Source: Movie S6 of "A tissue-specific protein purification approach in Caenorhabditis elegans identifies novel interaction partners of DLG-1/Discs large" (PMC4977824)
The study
The authors develop a way to purify protein complexes from chosen tissues of the nematode Caenorhabditis elegans, using tissue-specific biotinylation and mass spectrometry. They also examine where one previously uncharacterised protein, MAPH-1.1 (F32A7.5), is found in living worms and how it behaves there.

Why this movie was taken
It is the example of fluorescence recovery after photobleaching (FRAP) in the hypodermis. The worm carries GFP inserted at the endogenous maph-1.1 locus by CRISPR/Cas9, so the grey signal reports GFP::MAPH-1.1; no other marker is described. A laser is used to bleach GFP in part of the field. Single panel, spinning disc confocal, 60x oil objective; the image appears rotated, leaving black corners. The printed clock runs from -20 s to 100 s over 121 frames, about 1 s apart; zero is presumably the bleach. No scale bar is seen in the first and last frames; the worm's stage and the exact bleached area are not given.

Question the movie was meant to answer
Does GFP::MAPH-1.1 fluorescence in the bleached area change after bleaching, and if so how fast and how far?

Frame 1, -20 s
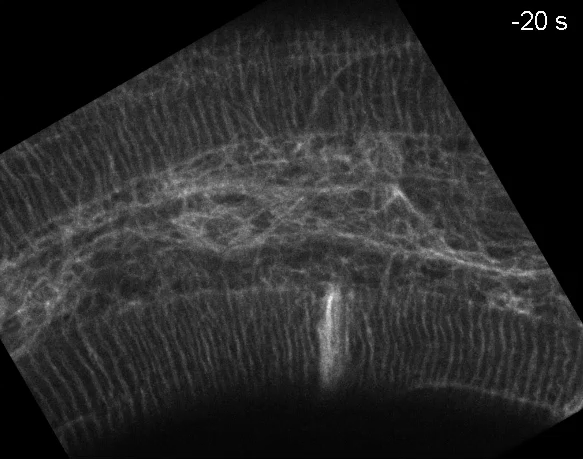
The hypodermis is the thin epithelium beneath the worm's cuticle, and most of it is one syncytium, hyp7, with lateral rows of seam cells embedded in it. In other studies, its microtubules form parallel circumferential bundles where it thins over the body-wall muscles and a meshwork in lateral hyp7 and the seam cells (PMC7755398). They support tissue shape and transport. Endogenously tagged GFP::MAPH-1.1 shows this same arrangement here: closely spaced, near-parallel lines flank a lateral meshwork of crossing strands, with thicker lengthwise bundles that may follow seam-hyp7 borders. GFP::MAPH-1.1 has been used elsewhere as a microtubule label (PMC7755398), though no separate marker in this movie confirms it. Dark gaps in the mesh are probably organelles or nuclei that exclude the protein. One much brighter circumferential streak may be a dense bundle or a neuronal process; a single image cannot tell which.

The bleach will permanently darken GFP in one area without, ideally, removing the protein. Any returning signal must therefore come from unbleached molecules, through diffusion and exchange on the filaments, microtubule turnover, or transport. Lasting darkness could mean stable binding to a stable lattice, or a local supply that the bleach has depleted. At -20 s the filaments are continuous, with no obvious bleached patch, so this frame gives the pre-bleach reference.

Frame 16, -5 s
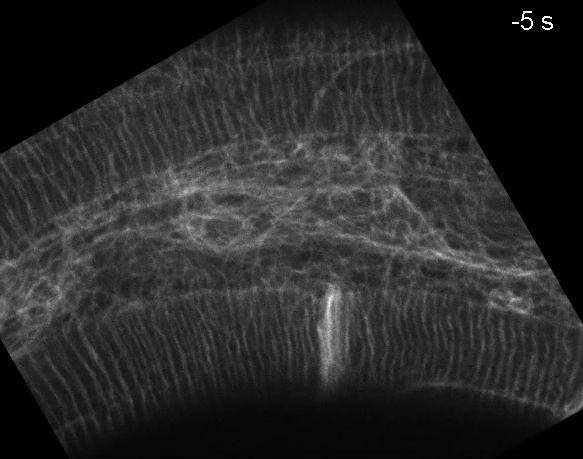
The hypodermis holds its circumferential array steady while the lateral meshwork slowly remodels. Over these 15 s the parallel GFP::MAPH-1.1 lines keep their positions and spacing, and the very bright circumferential streak, which appears to contain several parallel strands, neither moves nor fades noticeably. Along the lateral ridge, strands shift gradually: those around one oval, signal-poor area settle into a clearer ring, and a bright peak where strands converge weakens.

The mesh may be changing through microtubule growth, shrinkage and sliding, or because organelles push filaments aside. A slight change in depth could also bring different strands into focus, though the stable flanking lines argue against large sideways movement of the worm.

This steadiness does not show that MAPH-1.1 stays bound: molecules could exchange rapidly while the filament pattern looks constant. No bleached area has appeared, so the array provides a stable baseline, whereas recovery in the mesh would be harder to separate from strand movement.

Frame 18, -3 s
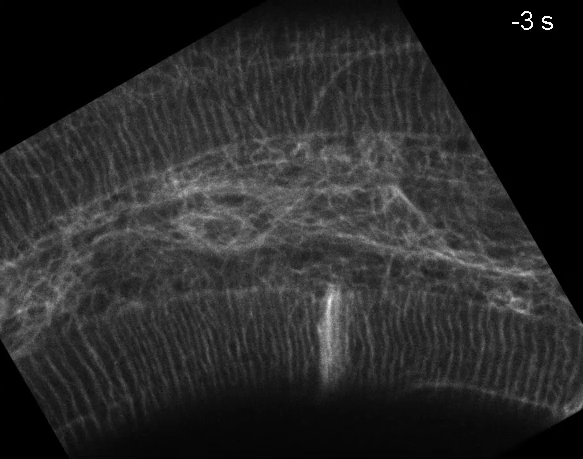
The hypodermis holds essentially the same GFP::MAPH-1.1 pattern over these 2 s, with no bleached area yet. The circumferential lines, the very bright streak and the ring around the oval, signal-poor area all stay in place, and fine strands in the lateral mesh differ only slightly, no more than the variation from one second to the next.

That is expected if the protein marks microtubules: in other cells, growing ends typically advance only tenths of a micrometre per second, so little of the network could be rebuilt in this time. A freely diffusing protein, by contrast, could cross several micrometres of shared cytoplasm. The coming bleach can therefore probe molecular exchange that this steady pattern hides: signal returning within a few seconds onto lines that have not moved would favour exchange of MAPH-1.1 over rebuilding of the filaments.

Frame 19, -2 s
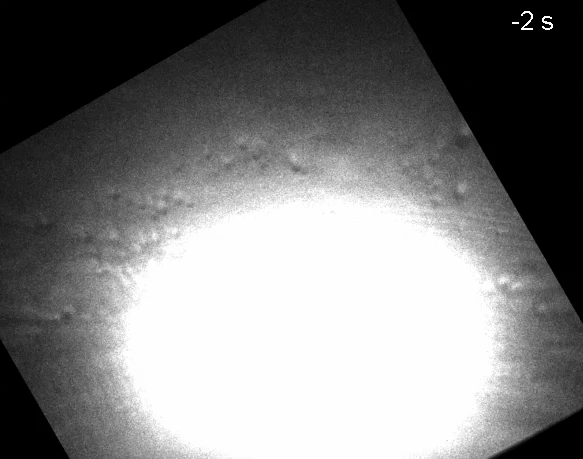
GFP::MAPH-1.1 in the flanking hypodermis is now probably being bleached: intense light drives its GFP through repeated excitation until the chromophores are permanently destroyed. The glare is centred on the circumferential array near the very bright streak and reaches into the lateral ridge, but it is scattered and saturating laser light, not a rise in MAPH-1.1, and it probably spreads well beyond the area actually bleached. Small grains outside it, mostly along the lateral ridge, are probably organelles or lipid droplets scattering this light.

The filaments cannot be followed here, so neither loss of signal nor damage can be judged yet. If MAPH-1.1 exchanges quickly, molecules entering the beam while it is on will be bleached too, and some will leave again, blurring the dark area's edge and dimming its surroundings. The bleach starts by -2 s, so clock zero, assumed earlier to be the bleach, more likely marks its end or the first image after it.

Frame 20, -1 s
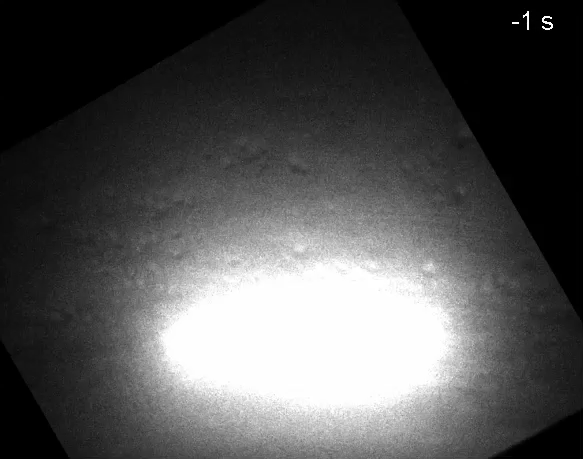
GFP::MAPH-1.1 in the flanking hypodermis is probably still being bleached, now under less light or for a smaller part of this exposure. The saturated glare has shrunk to an elongated area over the circumferential array, and scattered light has dimmed across the lateral ridge. This fall cannot be read as MAPH-1.1 leaving the filaments. Loss of glowing GFP may contribute, but the laser covering another part of its target, or ending partway through the image, would explain it as well.

Grains along the ridge have faded with the glare while others show at its new edge, as expected if organelles or droplets are merely scattering the light.

The filaments remain hidden, so neither bleaching depth nor exchange can be measured. Because illumination spans at least parts of two images, fast-exchanging MAPH-1.1 could already be replacing bleached molecules, so the first clear image may miss the earliest recovery.

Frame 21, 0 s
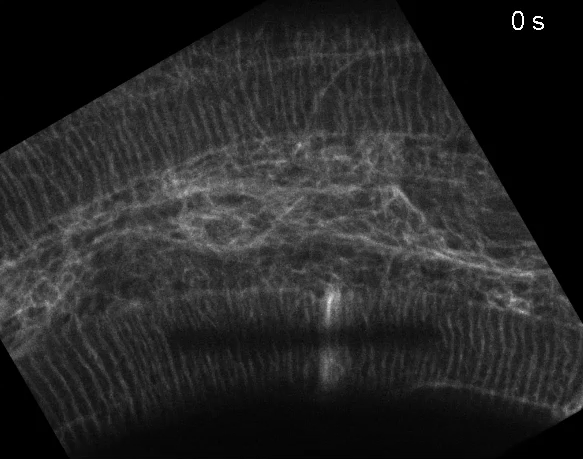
The hypodermis now carries a narrow, sharply dimmed band of bleached GFP::MAPH-1.1 running lengthwise across the circumferential array and cutting through the very bright streak. At its centre the lines keep about 40% of their signal and the streak about a quarter. Because the lines continue on both sides and a faint trace of the streak crosses the gap, the filaments probably still span it, bearing MAPH-1.1 whose GFP no longer glows. Severing by the laser is less likely but not excluded. The lateral mesh remains intact, confirming that the glare greatly overstated the bleached area; zero is the first clear image after bleaching.

The band's two ends, where it stops between neighbouring lines, are fairly abrupt, but its long edges, which cross the lines, are graded, and the lines just outside have already lost 10-25% of their signal. Bleached MAPH-1.1 was therefore probably already moving out along the lines during the bleach, although stray light would also dim them.

Each crossed filament now has bright segments flanking a dark one. Inward filling from the edges would suggest spread along filaments or through nearby cytoplasm; uniform return would favour exchange with a well-mixed soluble pool.

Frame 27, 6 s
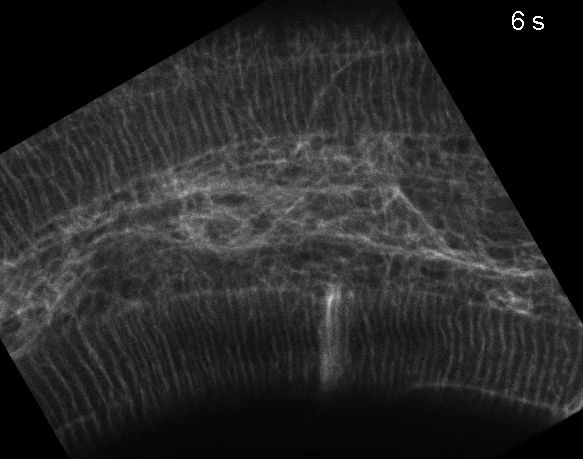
MAPH-1.1 moves rapidly along the hypodermal filaments, with unbleached GFP-tagged molecules replacing bleached ones within seconds. The band is shallower at 1 s, its long edges soften by 2-3 s, and by 6 s the lines have regained about a quarter to a third of the signal they lost and the very bright streak nearly two fifths, leaving a shallower, broader dim zone. The lines reappear across it in their old positions and the streak is bridged again, so the filaments were almost certainly not severed.

The lines on either side darken as the band brightens, from about 90 to 80% of their starting level on the lateral side. Roughly nine tenths of the missing signal is still in this stretch of the array, so bleached and glowing molecules have mainly been traded locally. The trade is strongly directional: the band's long edges blur, while beyond its ends the unbleached lines barely dim. Free mixing through open cytoplasm should have blurred both. MAPH-1.1 therefore probably slides along its filaments or unbinds and rebinds within the same line, although cytoplasm divided into circumferential lanes could look similar. Rebuilding of microtubules is less likely, since whole lines regain signal together without visible growing ends.

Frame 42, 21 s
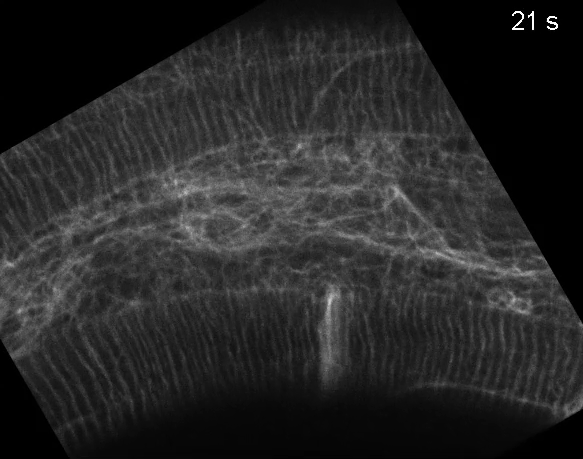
MAPH-1.1 keeps returning to the flanking hypodermis, but more slowly and incompletely. The lines at the band's centre have now regained about 40-50% of the signal they lost and the very bright streak about 60%. The lines run across the former band with little interruption, so its outline is hard to see, yet they remain at only about two thirds of their starting brightness. The lines on either side have dimmed to about three quarters to four fifths, so much of the remaining darkness is bleached protein now shared along the same lines. This slower phase probably reflects glowing MAPH-1.1 arriving from farther along the lines, though a slowly exchanging fraction would look similar. The unbleached mesh and opposite array barely dim, so imaging itself explains little of the deficit.

The lateral mesh, outside the bleach, keeps remodelling: a short oblique strand near the oval area fades, while another leading from the bright convergence point becomes clearer. The flanking lines barely move meanwhile, which strengthens the case that MAPH-1.1 turns over on persisting filaments rather than returning through their reconstruction.

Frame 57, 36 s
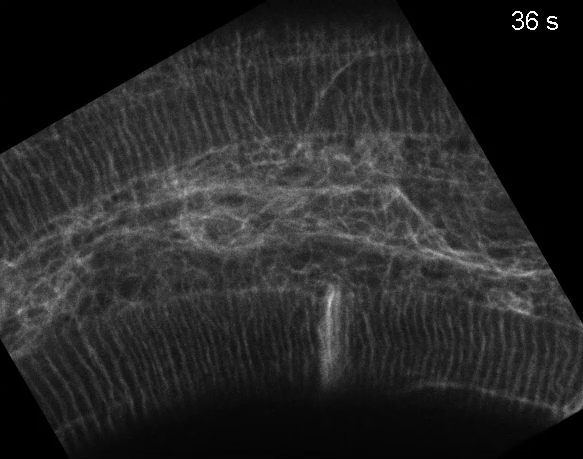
The hypodermis is still slowly refilling the bleached region: the lines and the very bright streak stay continuous and in place while the regained share of their lost signal rises from about 40-50% to 45-55% in the lines and from about 60 to 67% in the streak. The band's centre remains only modestly darker than the lines beside it, which have stopped dimming. Bleached and glowing molecules are therefore approaching local balance, and further return must draw on MAPH-1.1 from outside this stretch of the array.

Along the lateral ridge, part of the filament network is being rearranged. The oblique strand that had become clearer beside the bright convergence point persists until about 26 s, then breaks up and gives way to finer strands by 36 s. Meanwhile, oblique strands next to the oval, signal-poor area become more distinct from about 28 s. Microtubules probably shrink, grow, slide or regroup here, but no individual end can be followed, and slight movement in depth could contribute.

The fine mesh thus changes over several seconds while the flanking array holds still, suggesting that its filaments are less stabilised or anchored.

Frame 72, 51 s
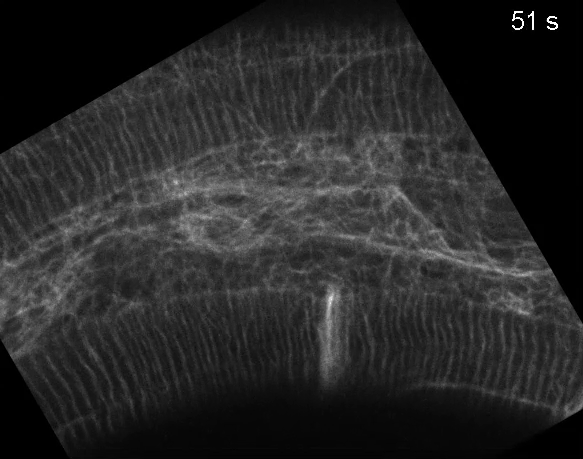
MAPH-1.1 on the flanking hypodermal filaments is still recovering slowly: from 36 to 51 s the lines gain about another 5% of the signal they lost, reaching 50-60%, while the very bright streak holds near 68%. The lines keep their places, and those beside the former band now brighten slightly too. Glowing protein is probably entering this whole stretch of array from beyond it, rather than only levelling out within it. The remaining deficit cannot yet be called stable binding, because the surrounding supply is itself diluted with bleached molecules.

The lateral ridge keeps remodelling, chiefly in its finer strands. One short, straight strand between the two lengthwise bundles, which emerged around 30 s, brightens to a peak near 42 s and has largely faded by 51 s. A small microtubule bundle may have assembled and come apart, or tilted through the focal plane. The oval, signal-poor area keeps its rim with little change, which fits a nucleus or large organelle that microtubules surround.

The thick lengthwise bundles and the convergence point hold their positions, so the ridge combines lasting bundles, perhaps along cell borders, with a labile mesh between them.

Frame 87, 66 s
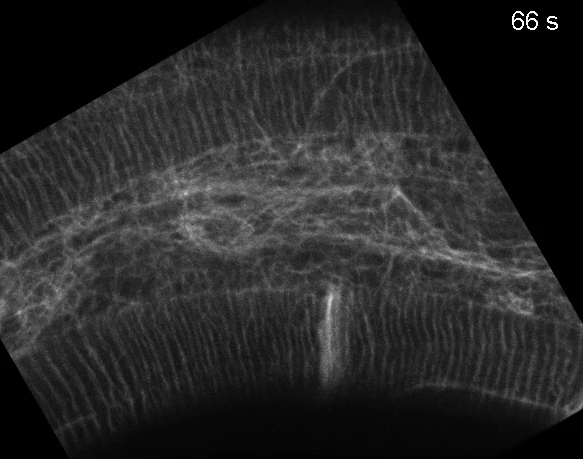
Microtubules along the lateral ridge probably continue to regroup, now including one of the thick lengthwise bundles. The bundle nearer the bleached array is bright and compact until about 56 s. Its middle stretch then weakens and loosens into several thinner strands by 66 s, though its course stays recognisable. Filaments may be sliding apart or shrinking there, or MAPH-1.1 may be leaving some of them; a slight local depth change could also contribute. At the same time a strand running from near the convergence point toward this bundle becomes more distinct, so loosening in one place accompanies consolidation in another.

The rim of the oval, signal-poor area becomes slightly clearer from about 61 s, without moving. The oval still behaves as a persistent obstacle, consistent with a nucleus or large organelle.

In the bleached array, recovery is still creeping upward: the lines have regained about 55-65% of their lost signal and the very bright streak about 70%, and the lines beside the former band brighten with them. Slow supply from farther away thus continues while the filaments themselves keep their places.

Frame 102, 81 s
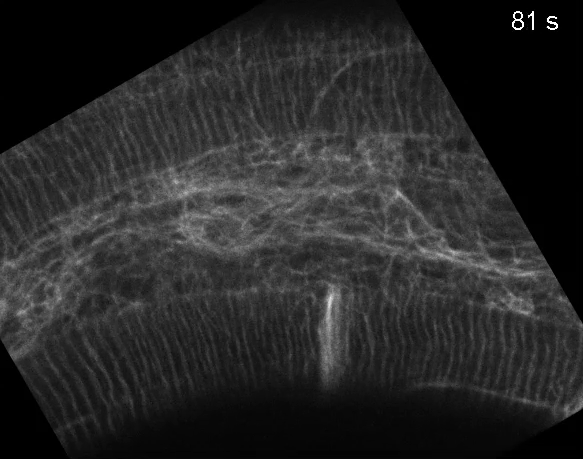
Microtubules along the lateral ridge probably keep regrouping, and the loosening now reaches the thick lengthwise bundle on the side away from the bleached array. At 66 s this bundle runs as a nearly straight, compact line to the bright convergence point. From about 74 s its stretch nearest that point becomes fainter and more diffuse, losing about a third of its contrast, as an open mesh of oblique strands grows more distinct between it and the oval, signal-poor area. The strand running from near the convergence point toward the other bundle strengthens meanwhile. Filaments may be splaying out of the bundle into these strands, but none can be followed doing so; local depth change or MAPH-1.1 redistribution could look similar.

The oval persists while its rim softens slightly, in keeping with small filament shifts around a lasting obstacle.

The bleached array shows little further filling, and its lines and very bright streak remain in place. Recovery is now close to a plateau, with the lines having regained about 55-70% of their lost signal. The lines on either side also remain dimmed, so much of the deficit is a shared local loss of glowing protein rather than MAPH-1.1 locked onto filaments.

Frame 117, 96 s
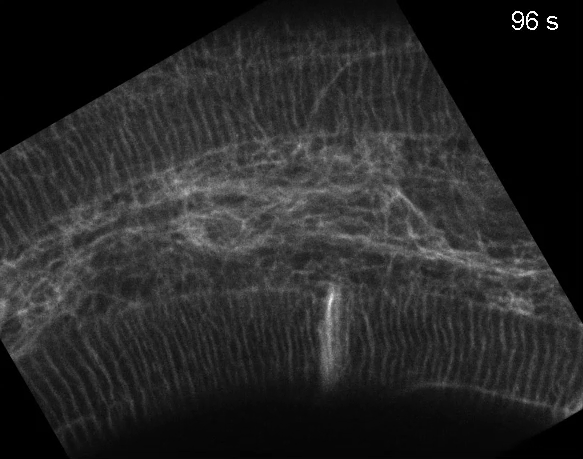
Microtubules along the lateral ridge probably settle into a rearranged pattern. The lengthwise bundle that loosened beside the convergence point stays loose, and the oblique strands between that point and the oval, signal-poor area remain, wavering briefly near 91 s. The strand running from near the convergence point toward the opposite bundle continues to strengthen and is now among the clearest in the mesh. Its steady gain over about half a minute, unlike the mesh's quicker flickers, suggests that filaments are gathering there or that MAPH-1.1 is accumulating on them; a slow depth change could contribute.

The oval's rim becomes slightly clearer again from about 91 s in the same place, again fitting a nucleus or large organelle with filaments shifting a little around it.

The bleached array shows no clear further filling, and its lines and the very bright streak keep their places. Recovery is at its plateau, about 55-70% of the lost signal in the lines and nearly three quarters in the streak, while the ridge is still rearranging. MAPH-1.1 thus turns over much faster than the filament pattern it marks.

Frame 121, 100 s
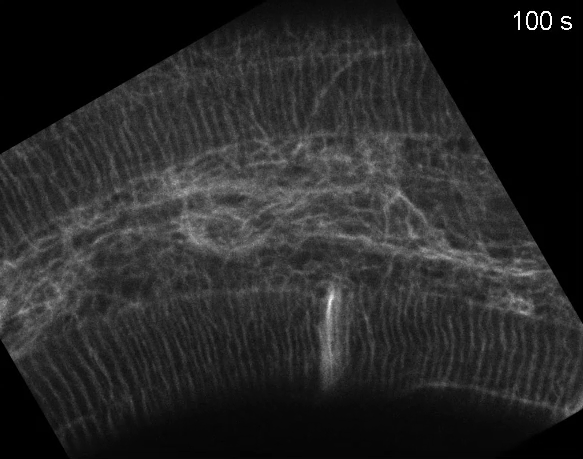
The hypodermis changes little over these last 4 s. The oval, signal-poor area keeps its rim, with differences no larger than those from one second to the next, so no rearrangement around it can be claimed. An oblique strand beside it looks clearer from about 98 s, in the place where similar strands lay before. Filaments moving slightly in depth or MAPH-1.1 binding may explain this as well as growth and shrinkage.

The circumferential lines and very bright streak keep their places across the former bleach, with no further filling. The movie thus answers its question: GFP::MAPH-1.1 recovers quickly but only in part. The lines regain about 55-70% of their lost signal and the streak about three quarters, with half of that return made within about 6-9 s and the rest over roughly a minute. This favours a mobile protein that repeatedly shifts position along persistent filaments. The missing part need not be immobile, because the lines on either side end 10-25% dimmer than they began: the bleach removed much of the local supply, and MAPH-1.1 crosses between lines poorly. A small bound fraction in the slightly darker centre remains possible.

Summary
The hypodermis beneath the cuticle is mostly one syncytium, with seam cells embedded along its sides. GFP::MAPH-1.1 lies along near-parallel circumferential lines flanking a looser lateral mesh, matching the microtubule layout known from other studies (PMC7755398), though no second microtubule marker confirms it here. From -20 to -3 s the lines hold still while the mesh slowly remodels. Laser glare at -2 and -1 s marks the bleach, and at 0 s a narrow lengthwise band across one flanking array is dark. The band is shallower by 1 s and blurred by 2-3 s, while the lines on either side dim as it brightens. By 6 s a quarter to two fifths of the lost signal has returned; by 21 s the outline is hard to see, but the lines are still only about two thirds as bright as before. Slow return continues to about 66-80 s. The lines keep their places throughout, so bleached and glowing molecules probably exchanged on persisting filaments, by sliding or by unbinding and rebinding along them. The ridge meanwhile keeps regrouping: two lengthwise bundles loosen, fine strands come and go, and one strand near a convergence point strengthens from about 60 s to the end.

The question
Yes: GFP::MAPH-1.1 fluorescence recovers, quickly but incompletely. At 0 s the lines in the band's centre keep about 40% of their signal and the very bright streak about a quarter. At 6, 21 and 36 s the lines have regained about 25-30, 40-50 and 45-55% of what they lost, and by 100 s about 55-70%; the streak reaches about three quarters. Half of the eventual return takes about 6-9 s, followed by a slower phase lasting roughly a minute. Unbleached tissue dims only 2-3%, so imaging explains little. The missing third or so is not simply immobile protein, since the lines beside the band also end 10-25% dimmer; the bleach depleted the local supply. One worm, one plane and an unknown display scale limit how exact these fractions are.

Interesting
First, MAPH-1.1 spreads along the lines far more readily than between them. The band's long edges blur within 1-3 s, but beyond its ends the unbleached lines barely dim. The protein may slide or rebind along its own filaments, or the thin cytoplasm over muscle may be divided into lanes. I am confident of the direction, less of its cause. Bleaching soluble GFP in the same place, and narrow bleaches placed along and across the lines, would separate these.

Second, the circumferential lines keep their places for two minutes while the fine ridge mesh loses its pattern several times faster, although the thick bundles and the oval largely persist. Flanking filaments may be better anchored, perhaps near muscle attachments. I am confident of the difference, not of its cause. Tagged tubulin with a growing-end marker in thin depth stacks, with and without attachment proteins, would test it.

Third, the very bright streak contains several strands, is bleached more deeply and regains at least as large a share of its signal as its neighbours, at least as fast. Its brightness therefore probably reflects more filaments rather than tighter binding. Whether it belongs to the hypodermis or to a neuron is unsure. A neuronal membrane marker would settle its identity.

